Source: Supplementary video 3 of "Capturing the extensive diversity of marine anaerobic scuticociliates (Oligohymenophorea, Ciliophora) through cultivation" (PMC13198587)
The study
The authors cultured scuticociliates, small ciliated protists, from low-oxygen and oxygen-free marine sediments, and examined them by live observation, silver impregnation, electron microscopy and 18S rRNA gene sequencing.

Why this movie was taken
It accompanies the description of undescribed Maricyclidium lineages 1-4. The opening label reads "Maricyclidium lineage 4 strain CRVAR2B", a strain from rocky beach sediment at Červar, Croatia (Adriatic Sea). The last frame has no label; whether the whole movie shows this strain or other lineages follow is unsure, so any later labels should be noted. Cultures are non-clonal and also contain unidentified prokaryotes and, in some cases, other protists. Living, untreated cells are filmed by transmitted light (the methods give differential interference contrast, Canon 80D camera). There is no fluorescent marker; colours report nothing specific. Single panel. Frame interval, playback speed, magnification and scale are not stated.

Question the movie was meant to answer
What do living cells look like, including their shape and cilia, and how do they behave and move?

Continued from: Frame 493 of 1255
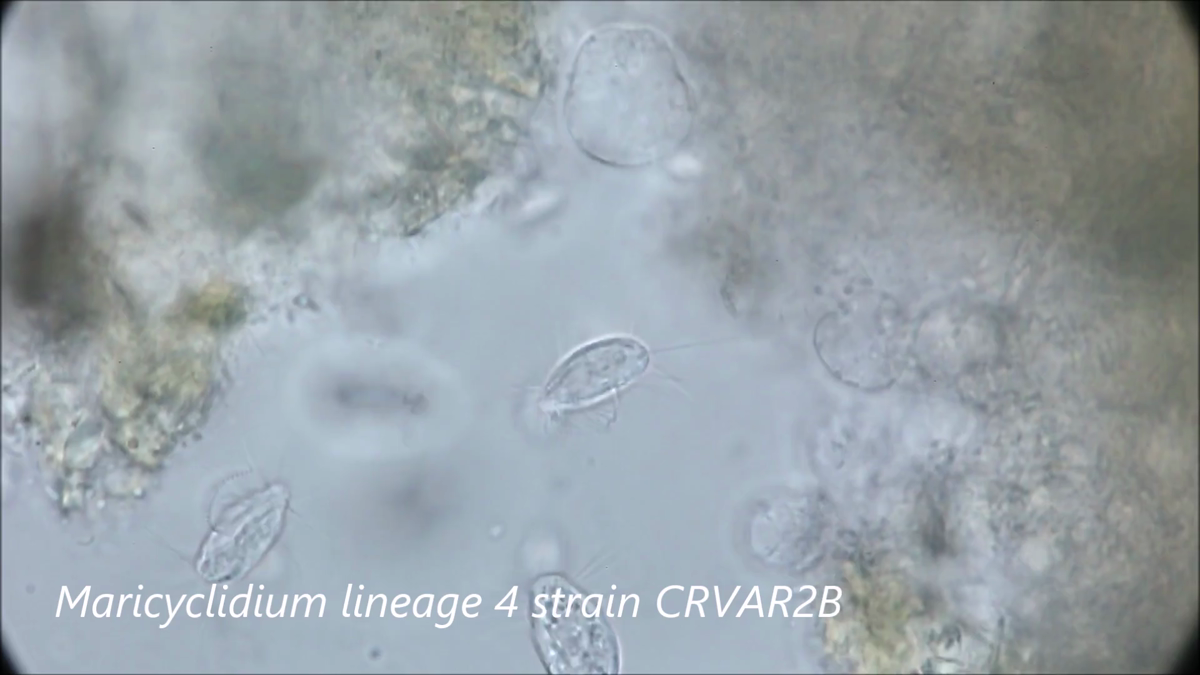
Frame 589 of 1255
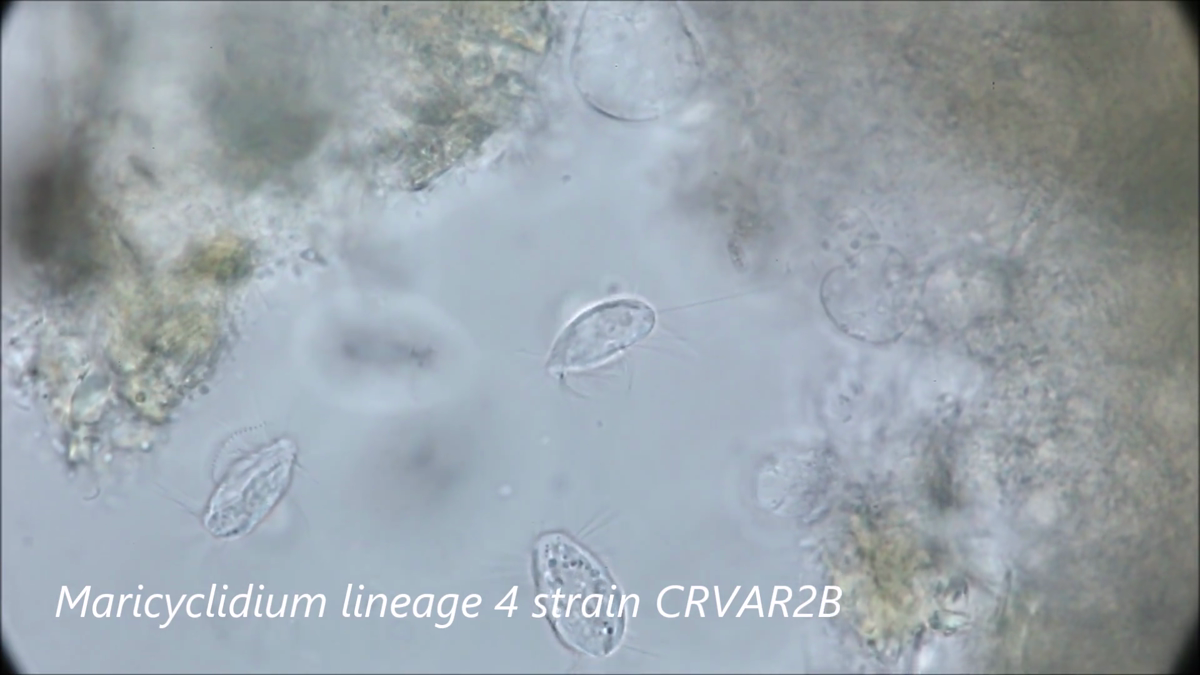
The *Maricyclidium* cells stay put and keep their oral cilia beating while small protists pass close by. The cell beneath the detritus alternates between a wide dotted arc and a drawn-in membrane throughout, and the upper cell's loop switches between a round sail and an angular fold. Both bodies stay in place, with caudal cilia trailing. The upper cell's front end looks narrower at the close, with curved oral cilia below it; it has probably rolled or tilted slightly, though focus also changes.

A small protist leaves the edge of the upper detritus, crosses to the blurred cell by about frame 525, reaches the anterior tip of the cell beneath the detritus by 538, then slides along that cell's flank and fades near 553. Its steady course past still particles indicates swimming, and its growing blur suggests it passes at another depth. The resident cell neither darts nor stops beating.

The small body at the granular cell's tip disappears there by frame 502, and a similar one shows beside that cell's flank by about 520. This fits a pass above or below the cell better than prey held at the mouth, although brief contact cannot be excluded.

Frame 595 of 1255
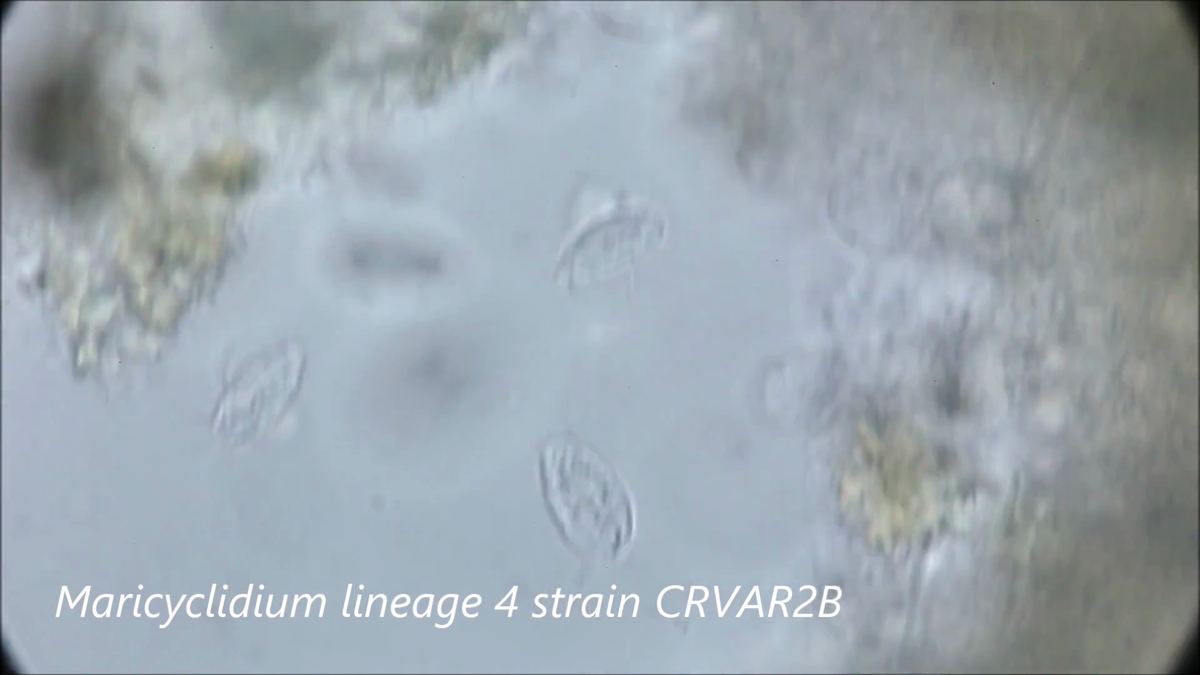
The *Maricyclidium* cells remain paused, probably still filter feeding. The three nearer cells and the blurred one keep their spacing and headings relative to each other and the detritus while the whole field is moved, so none has swum.

A simultaneous focus change brings a different level of each body into view. The granular cell and the cell beneath the detritus now show lengthwise lines instead of mainly granules, probably cortical ridges or the rows along which somatic cilia are anchored, though motion blur may strengthen them. The granules are therefore out of focus, not lost.

The upper cell's paroral loop still hangs from its mouth side at frame 592. The pale, rounded body against its opposite flank is therefore not that membrane. It is more likely a small, out-of-focus protist lying close to the cell. The dotted paroral arc of the cell beneath the detritus fades along with its body outline and fine cilia, so whether it is still beating cannot be judged here.

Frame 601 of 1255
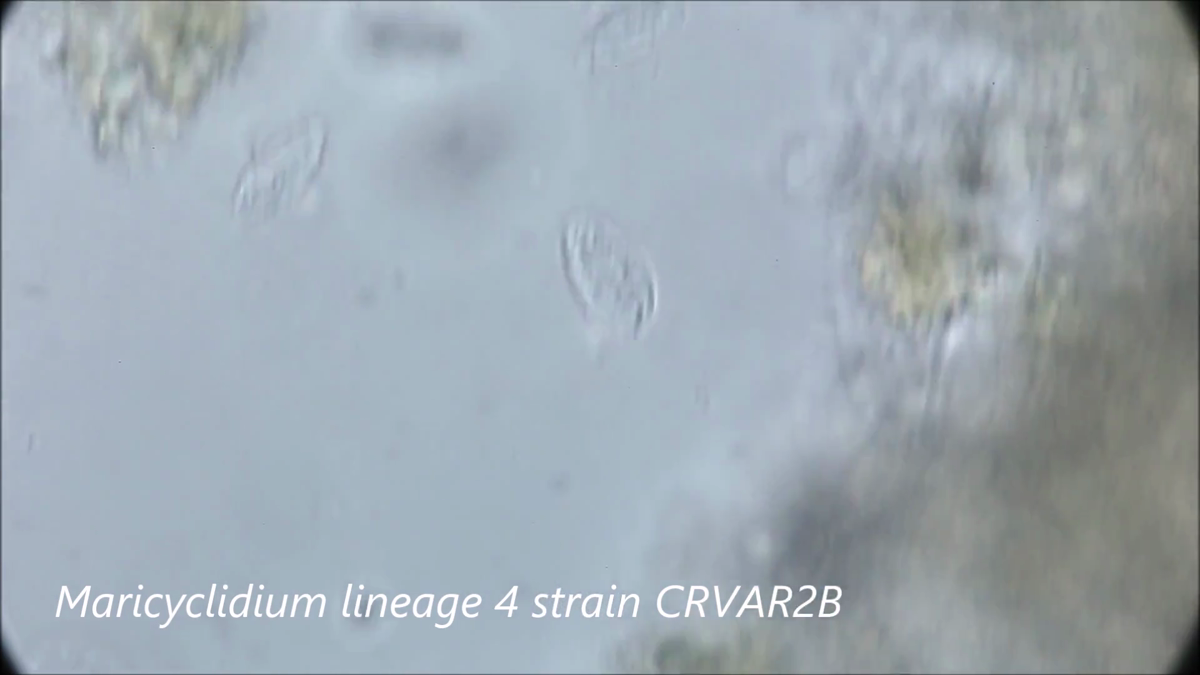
The *Maricyclidium* cells stay paused, probably still filter feeding. The granular cell, the cell beneath the detritus and the blurred cell shift by the same amount as both detritus clumps while the field is moved, so none swims or turns. The upper cell moves with them until it is partly out of view. The pale, rounded body stays against the flank opposite its mouth and travels with it through frame 598, as expected of a small protist resting near the cell rather than one swimming past.

The lengthwise lines on the granular cell grow stronger near its margins as its outline breaks up at the rear. The focus is probably passing through its ridged or ciliated cortex, though motion blur adds to the streaks, with no sign that the cell is opening or losing contents.

The newly exposed open water holds only small particles and no recognisable *Maricyclidium*. This fits the idea that the cells gather near detritus, perhaps where bacteria are plentiful, but one shallow focal plane could miss others.

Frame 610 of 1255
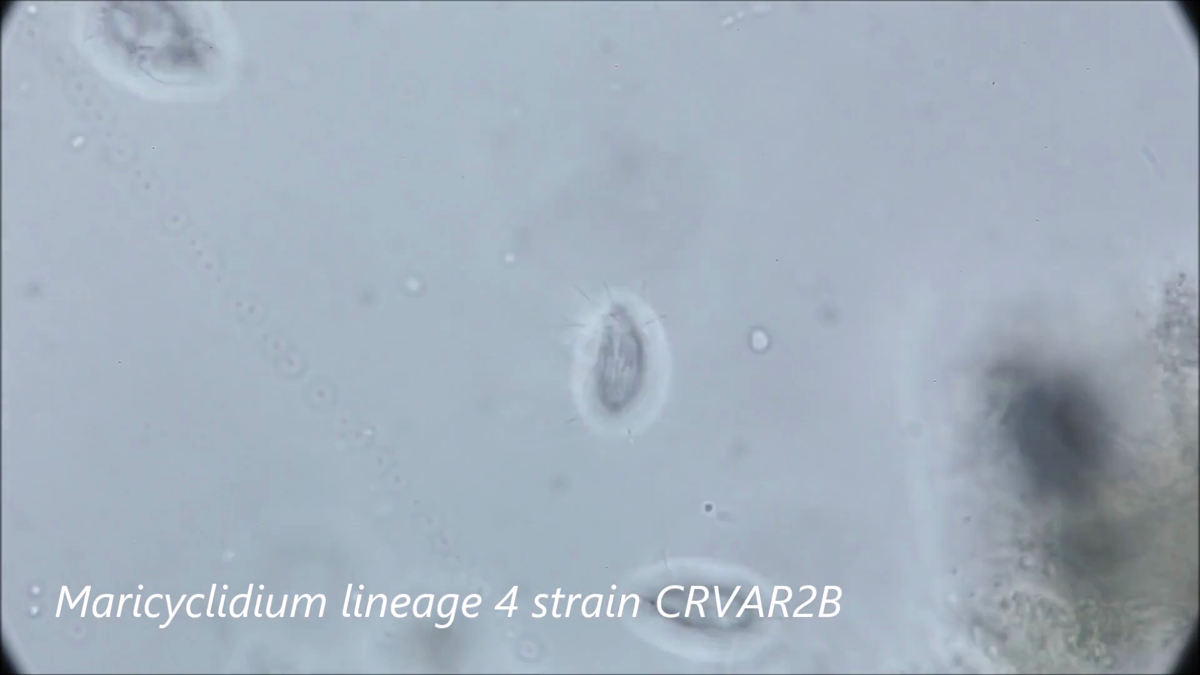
The *Maricyclidium* cells near the detritus are still paused when this shot ends: through frame 607 the granular cell and the cell beneath the detritus move only with the field. The granular cell's refractile contents return as its lengthwise lines fade, confirming that focus had hidden them. A rounded, granular body comes into view without moving on its own, possibly a rounded-up protist or a cyst.

By frame 609 the movie has cut to a different field under the same strain label, so these cells cannot be followed from earlier ones. The central cell has stiff, separate cilia fanning from one end, probably the anterior, with a few more near the other, and faint lengthwise lines suggest ciliary rows or cortical ridges. This is again the resting posture, but two near-identical frames cannot show how long it lasts. The pale rims around the cells look like phase-contrast halos, not capsules. Cells lying in open water beside a dense mass weaken my suggestion that they gather closely on detritus.

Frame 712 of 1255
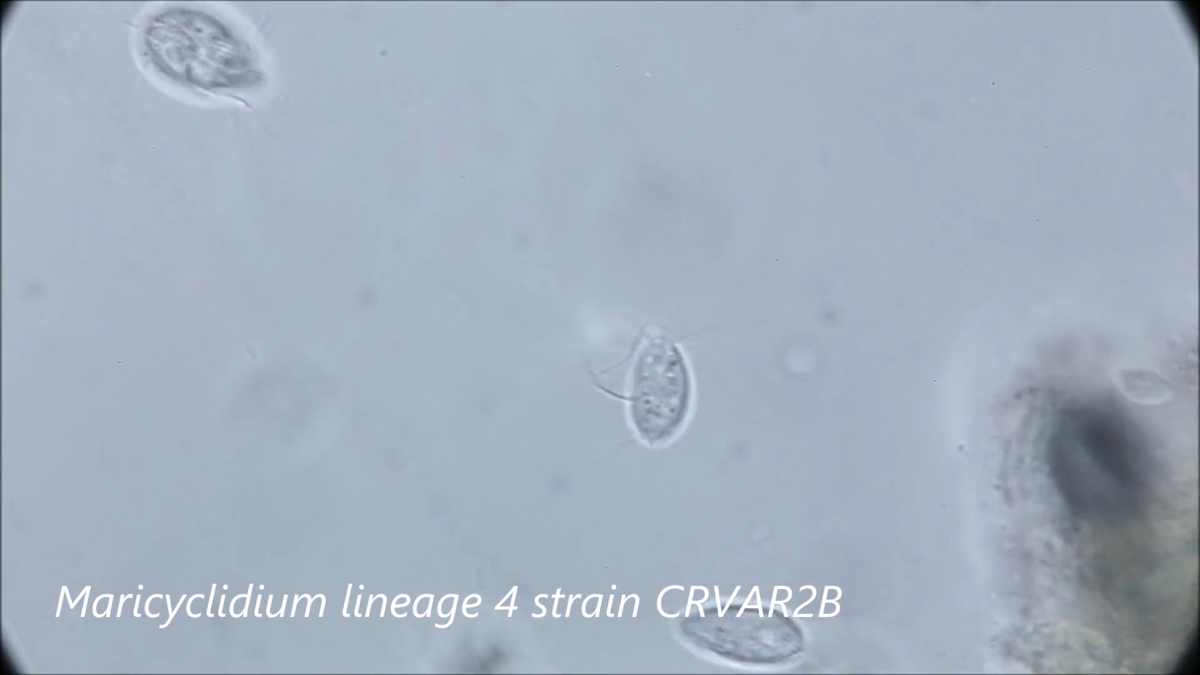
Two *Maricyclidium* cells in this second field use their paroral membranes differently while both rest. The broad cell at the edge of view beats: its membrane alternates between a dotted, bowed row, as at frames 634, 649 and 655, and a thin line drawn toward the body, as at 631, 652 and 658. The central cell instead holds its membrane out as a curved veil, in view by about frame 637, with a dark, arched edge that barely changes through the last view. Both lie in the same frames, so focus or jitter cannot explain the contrast. A held sail may be a sieving or resting phase between bouts of beating, though this is a guess. All three cells keep their spacing and headings through frame 695, then shift only with the field.

As focus moves deeper into the central cell, lengthwise surface lines give way to refractile granules, possibly food vacuoles or reserves, and the pale rim shrinks, supporting an optical halo over a capsule. A hazy bright spot near the veil at the end could be an out-of-focus particle.

A small spindle-shaped protist crosses open water toward the dense mass, coming into focus as it nears, then slows and turns at its edge. It is swimming, perhaps toward bacteria, but no feeding is visible.

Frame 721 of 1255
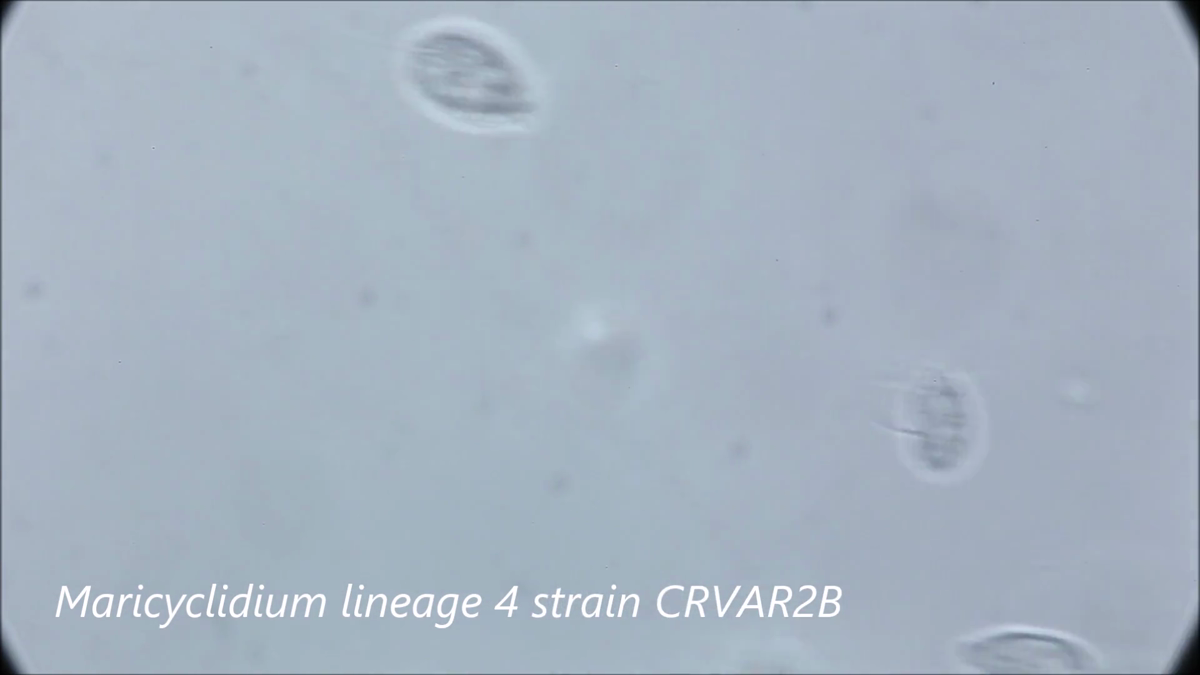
The three *Maricyclidium* cells stay paused, probably still filter feeding, because they keep their headings and nearly the same spacing while the field is moved, even as the dense mass leaves view. The central cell still holds the dark edge of its paroral membrane out from its flank, so being moved triggers neither an escape dart nor an obvious fold. The rest of the veil fades along with the granules and sharp outline, which fits blur better than retraction.

A defocused body in the open water shifts steadily by nearly its own width relative to the cells. It is probably another protist swimming or drifting at a different depth, though the focus change could add to the apparent shift.

The hazy bright spot I thought might be a particle near the veil does not move with the sample and is left behind by the cell, so it belongs to the optics and is not food.

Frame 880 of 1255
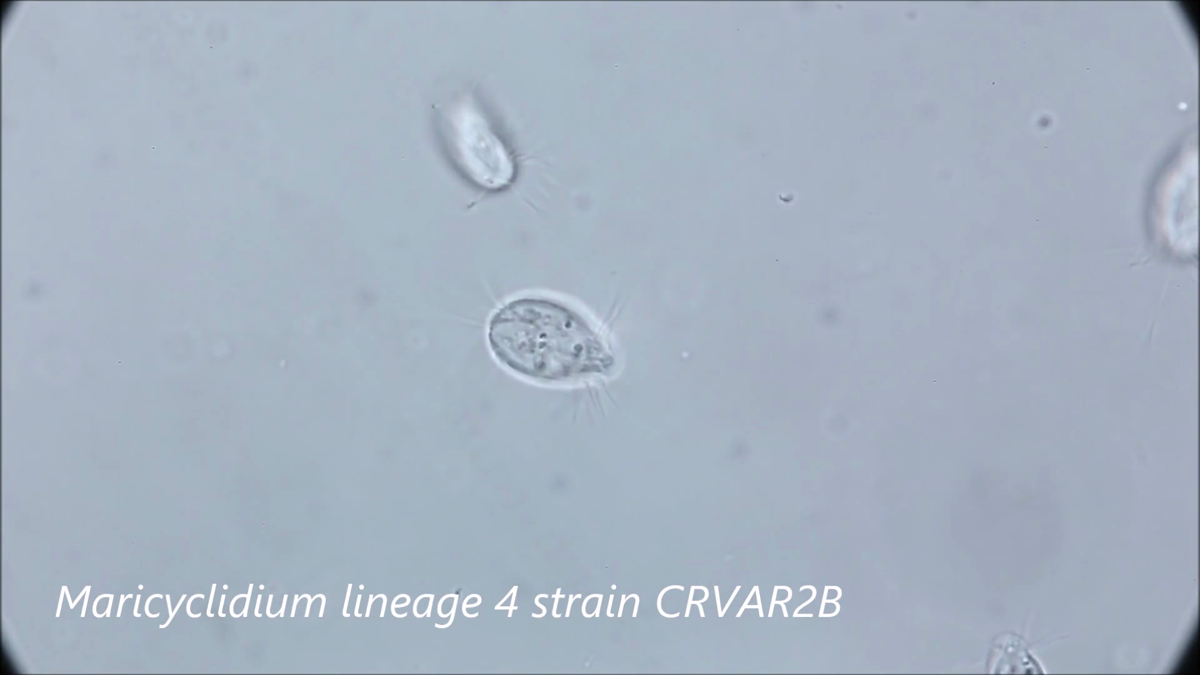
The broad oval cell feeds actively while staying in place. Its paroral membrane beats in open water: at one steady focal level, frames 802 to 820, it alternates between a bowed arc of separate dots (805, 811, 817) and a line pressed in toward the mouth (808, 814, 820). The arc borders a pale hollow near the narrow end, likely the mouth cavity. The granules and surface lines barely change between these views, so the membrane is moving, and focus does not explain it. By frame 880 the granules are sharp and the membrane is out of focus.

The oval cell and the central cell, which returns at the edge of view, keep nearly constant spacing, as do two newly exposed cells, a slender neighbour and one farther off. None swims, and none lies near obvious detritus. A long filament from the oval cell's rounded end is probably the caudal cilium.

The defocused body noted earlier comes into focus as a small protist and passes the oval cell before leaving view. Its continuous track confirms swimming over drift. The oval cell neither darts nor stops beating.

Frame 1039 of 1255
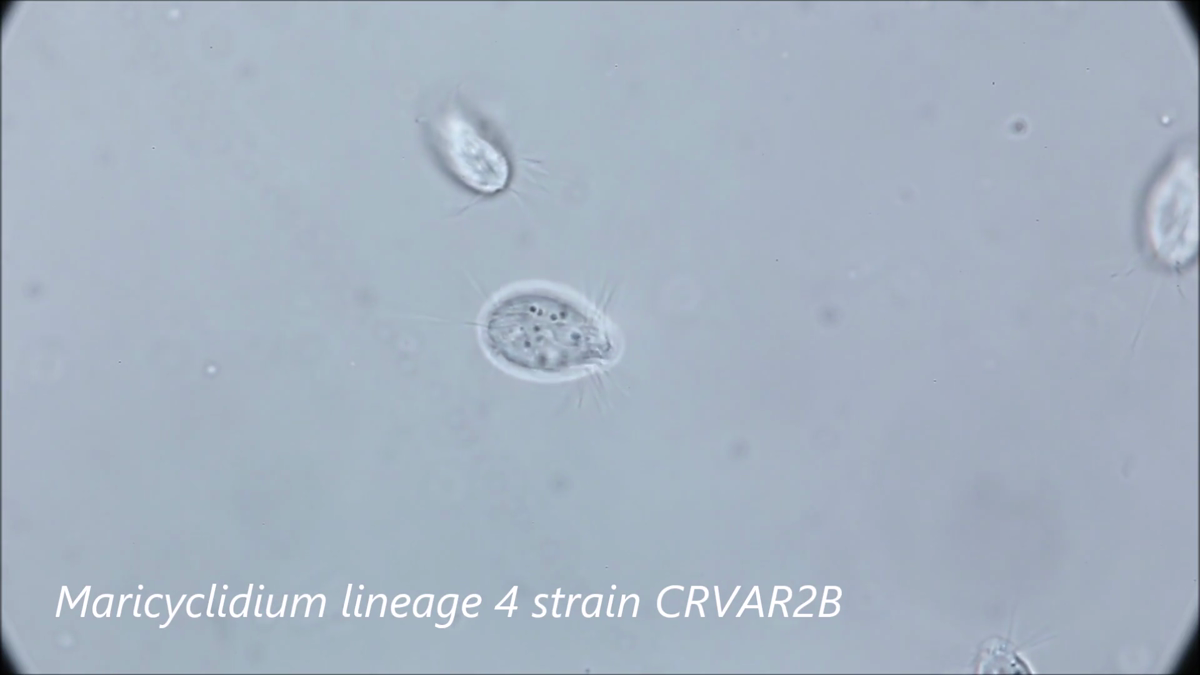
The oval cell keeps beating its oral cilia while its stiff somatic cilia stay fanned from the narrow anterior end. When focus passes through the mouth, about frames 910 to 937, its paroral membrane alternates every few frames between a row of fine stripes and a single drawn-in line. After focus leaves it, the narrow tip and mouth side still change from view to view, probably membranelles at work. The stiff cilia and caudal filament hardly move, so the beat is confined to the mouth.

The oval cell and its slender neighbour also turn slowly, by about seven degrees each in the same sense, and draw together by roughly a tenth of a cell length. Neither swims. A shared water movement, possibly including their own feeding currents, could do this.

The cell's interior is quiet. After focus passes through the lengthwise surface lines at frame 933, granules reappear in much the same arrangement, so the cytoplasm shows no obvious large-scale streaming, though small movements could be missed. The granules may be food vacuoles, reserves or symbionts.

The neighbour's granules sharpen at frame 933, just as the oval cell's blur, so the two probably rest at different depths.

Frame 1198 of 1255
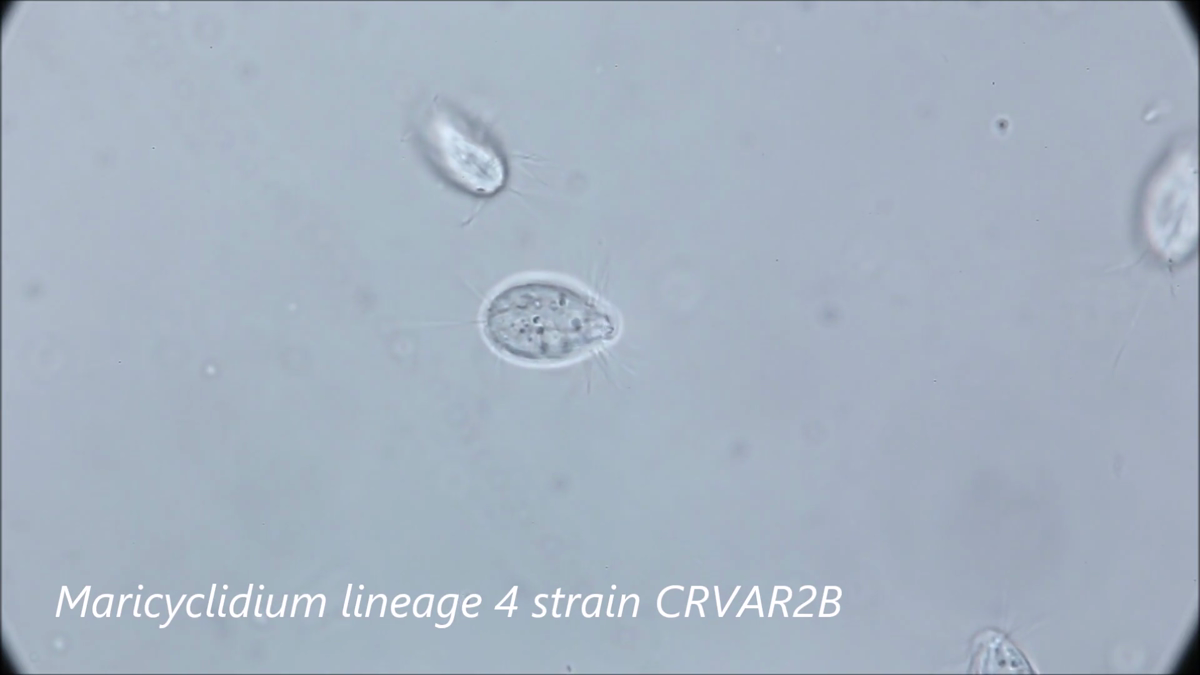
The *Maricyclidium* cells remain in place and the oval cell's mouth stays active, while two cells slowly change heading together. The oval cell's narrow anterior end swings toward its slender neighbour by about seven degrees, steadily through the interval, with its rounded rear moving much less. The slender neighbour turns about five degrees in the same sense, and the two draw closer by roughly a tenth of a cell length. The cell at the far edge does not turn with them, so the field itself is not rotating. A weak local flow, or the cells' own feeding currents, explains a shared turn better than independent steering or a caudal anchor, though none of these can be seen directly.

Rapid change persists at the oval cell's narrow tip and along its mouth side, probably beating membranelles and paroral membrane, while the stiff cilia beside them hold still.

The oval cell's familiar dark granules keep their pattern to about frame 1145, then partly rearrange as it turns. A slight roll, perhaps with a small focus change, explains this better than new cytoplasmic streaming. No food capture is resolved.

